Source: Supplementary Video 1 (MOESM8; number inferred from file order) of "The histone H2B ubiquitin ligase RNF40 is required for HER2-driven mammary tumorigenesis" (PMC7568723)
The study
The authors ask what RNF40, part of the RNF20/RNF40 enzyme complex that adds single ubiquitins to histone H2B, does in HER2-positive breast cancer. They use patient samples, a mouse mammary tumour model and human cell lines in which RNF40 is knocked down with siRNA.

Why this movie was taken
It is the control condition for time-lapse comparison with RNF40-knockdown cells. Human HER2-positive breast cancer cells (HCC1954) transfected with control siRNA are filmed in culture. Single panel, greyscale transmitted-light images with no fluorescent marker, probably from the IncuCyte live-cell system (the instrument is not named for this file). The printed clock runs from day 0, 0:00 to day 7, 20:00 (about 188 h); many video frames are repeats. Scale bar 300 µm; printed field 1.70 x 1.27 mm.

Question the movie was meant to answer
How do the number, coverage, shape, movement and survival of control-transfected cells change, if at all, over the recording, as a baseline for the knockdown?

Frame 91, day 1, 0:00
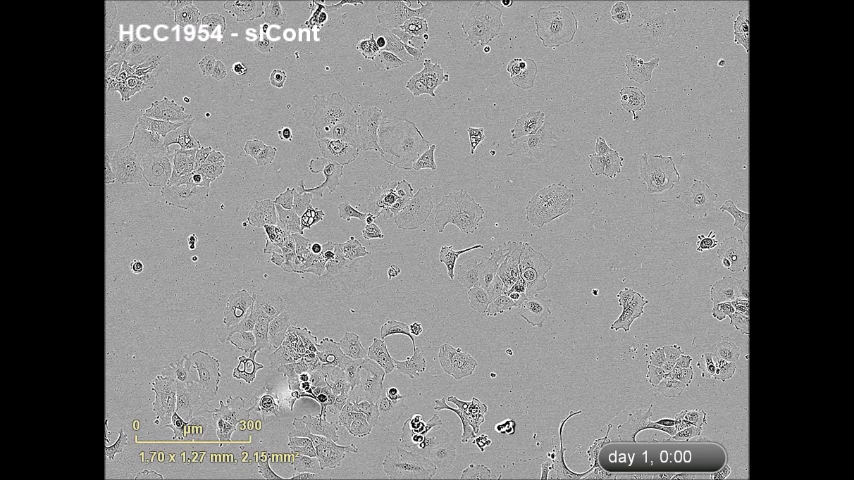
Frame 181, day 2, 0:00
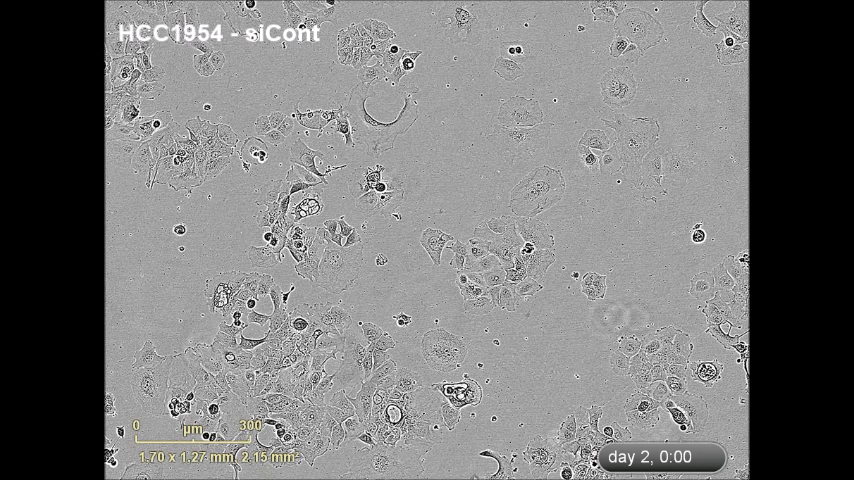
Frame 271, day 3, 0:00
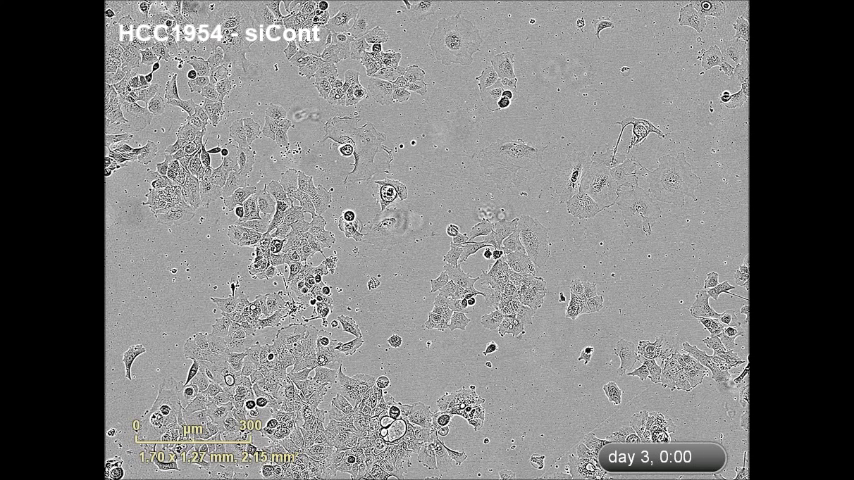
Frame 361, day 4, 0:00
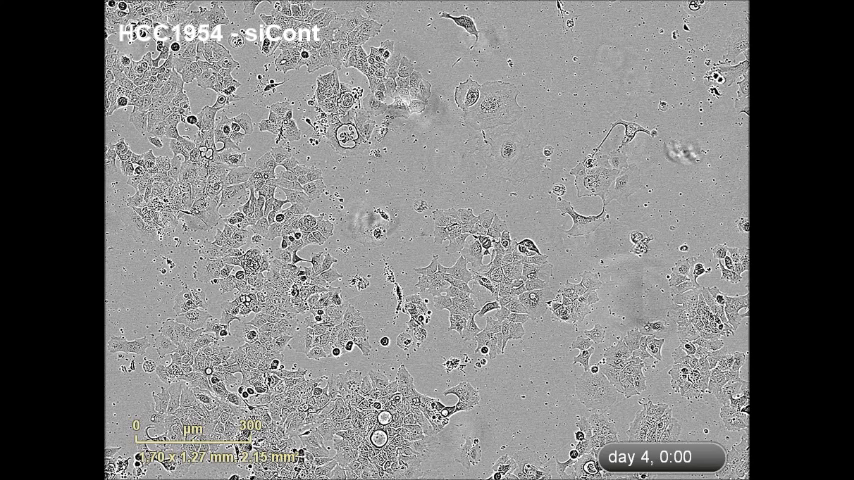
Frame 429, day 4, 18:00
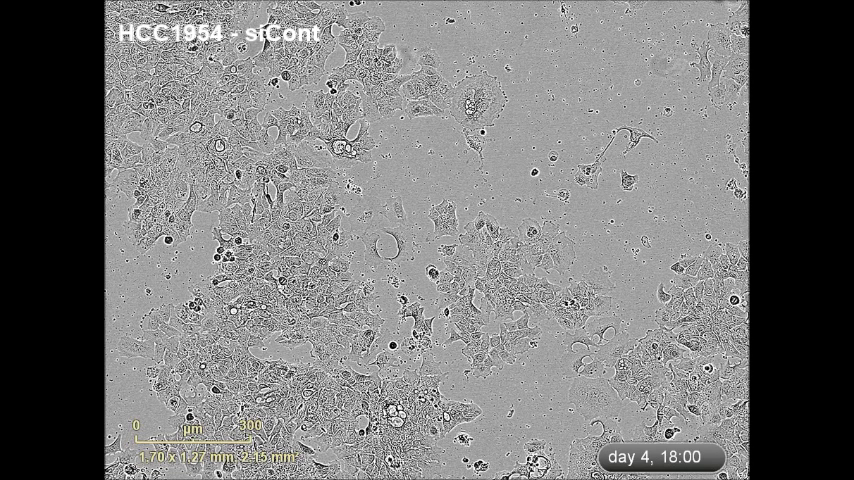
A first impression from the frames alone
Ring and arc cells around bare, round holes recur throughout the culture from the first day. Seen: large smooth arcs lie at the lower right by day 0, 10:00 to day 1, 2:00. Two thin cells frame a round bare patch at day 1, 0:00, and one is a collapsed bar two hours later. A cell with an oval hole (day 4, 16:00) has a larger, rounder hole at 18:00 and is a thin crescent by 22:00. Rings and arcs then recur around the branched cell to the end. The same order (hole, wider ring, crescent) in separate places and at different densities suggests a general habit of these cells rather than damage at one spot. Established: endothelial cells with reduced RhoA contractility can open large transcellular holes that actin later reseals. Inference: very thin, spread HCC1954 cells may dewet in a similar way without a toxin. Holes between two cells, or two cells meeting tip to tip, remain possible.

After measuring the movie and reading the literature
Round gaps open between touching breast cancer cells
In sparse cultures of HER2-positive breast cancer cells, smooth round bare patches open over a few hours and break into crescents; 13 of the 17 I traced lay between two or more cells, and 10 of them opened along a visible line of contact, so most are not holes through one cell.

First, what was not tested. No membrane, actin or force label exists; there was no blinded count, no rate per cell and no base rate for seams that stay closed. Both automatic detectors failed their positive control.

Rings and arcs are real from day 0 to day 7. I traced 17 closed-ring events by eye, 8 in this control movie and 9 in the knockdown movie. At least two cells bordered 13 of 17; four were unresolved. In 10 of 17 a contact line was visible before the gap. My first 12 were chosen as clear cases, 8 with a seam. Full-field frames then gave 5 more closed rings, only 2 with a seam. This weaker second sample lowered my confidence in the seam route.

The key day 4 example is not one cell with a hole. A flat cell rounds up; two hours later two cells lie together with a bright seam; the seam splits, becomes an oval, widens from about 960 to 2,780 square micrometres, and leaves a crescent. These are probable sisters, the only clear division among the ten seam events. The day 1 hole also starts at a seam and is bordered by three cells, not two. The lower-right arc is an open concave edge of one star-shaped cell that never closed.

The knockdown movie repeats the behaviour in pairs and in a cluster that opens several holes along its seams. It also shows a different route, an open arc closed off by a neighbour. The behaviour is therefore not unique to control; whether RNF40 changes its rate is unknown.

My reading is that most rings are gaps between cells, commonly opened when contact fails along a seam but holds at its ends. Tension rounding the free edges is inference. Plate handling does not explain the day 4 or day 0-1 onsets, though one gap appeared at an irregular scan and one knockdown ring at a stage jump.

Holes through single cells are not excluded. Main 491-559 and knockdown 461-491 showed no seam. The flat-cell gap at frame 117 narrowed to a strip beside its neighbour at 123 and did not clearly seal inside one cell, which corrects my first account.

The source paper's text passages, Figs 2-4 and S2-S4 do not show or mention rings. Holes between epithelial cells are known in monolayers, and endothelial tunnels are a different, smaller, single-cell case. What remains new is a modest example in a cancer cell line.

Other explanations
(1) Transcellular holes as in toxin-treated endothelium: 0.1 as the general explanation, 0.25 for at least one case. For: main 491-559 and knockdown 461-491 start as small round holes beside one granular body with no seam; main 117-147 involves a flat cell with one visible nucleus. Against: the 117 gap lies against a neighbour with prior contact, and at 123 it narrows to a strip rather than sealing inside the cell (I earlier called it gone, which was wrong); the 491 patch came from at least two bodies at 415-423 and the hole starts at the tip of a fixed rod; gaps of 45-73 um across exceed the roughly 20 um maximum diameter reported, though different cells need not share a size limit.
(2) Incomplete division, one binucleate cell with a hole: 0.1 for day 4; a thin bridge cannot be excluded without label.
(3) Vacuole opening or dying cells: 0.1-0.2 for single cases; knockdown 27-41 and 333-371 have vacuoles or debris on the border, and knockdown pair 379-387 had a vacuole before its seam.
(4) Plate handling: 0.05 as general cause; the frame 117 gap appears at the irregular 6:30 scan, and knockdown 183 coincides with a stage jump.

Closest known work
Nearest opened: PMC13469578: model of spontaneous hole formation in monolayers, with MDCK background on soft gels, from collective flow; division not necessary. Same: gaps open between epithelial cells and grow. Differs: confluent sheets on soft gel; here pairs and small clusters. Left as new: only that in HCC1954 pairs and clusters, seams can open into near-circular gaps and then crescents.
PMC5490010 (opened): endothelial toxin-induced transcellular tunnels, maximum radius about 10 um, actomyosin edge cable, resealing. Same: round, smooth-edged. Differs: endothelial, within one cell, smaller.
Abstract only: PMC13478634 (tissue holes when forces disrupt junctions), PMC10482382 (actin cables at concave fronts), PMC10959525 (toxin tunnels).
Searches 30, 31, 33, 34, 38, 39 found no report of such rings in HCC1954; title and abstract search only.

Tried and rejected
Enclosed-background segmentation: missed all 8 queried known holes. Ring detector: matched 5 of 9 queried known holes, but with 7,487 mostly false or duplicate hits, so matches may be chance; used only to find candidates. Both dropped for counting. Texture as proof of bare substrate: against at day 1 (SD 14.6 hole, 8.8 open, 9.7 cell), weakly for at day 4 (16.1, 13.5, 26.9), for at frame 139 (6.6, 5.6 open); inconclusive. Knockdown texture control was contaminated (open SD 51). Contours on the wrong edge (main 87, 551, 663; knockdown 461, 469, 491, 499, 655) discarded after viewing. Threshold rim extents inflated and not monotonic. Not run: blinded scoring, rate per cell, base rate of seams that stay closed, sister lineage for the other nine seam events, any label-based test.

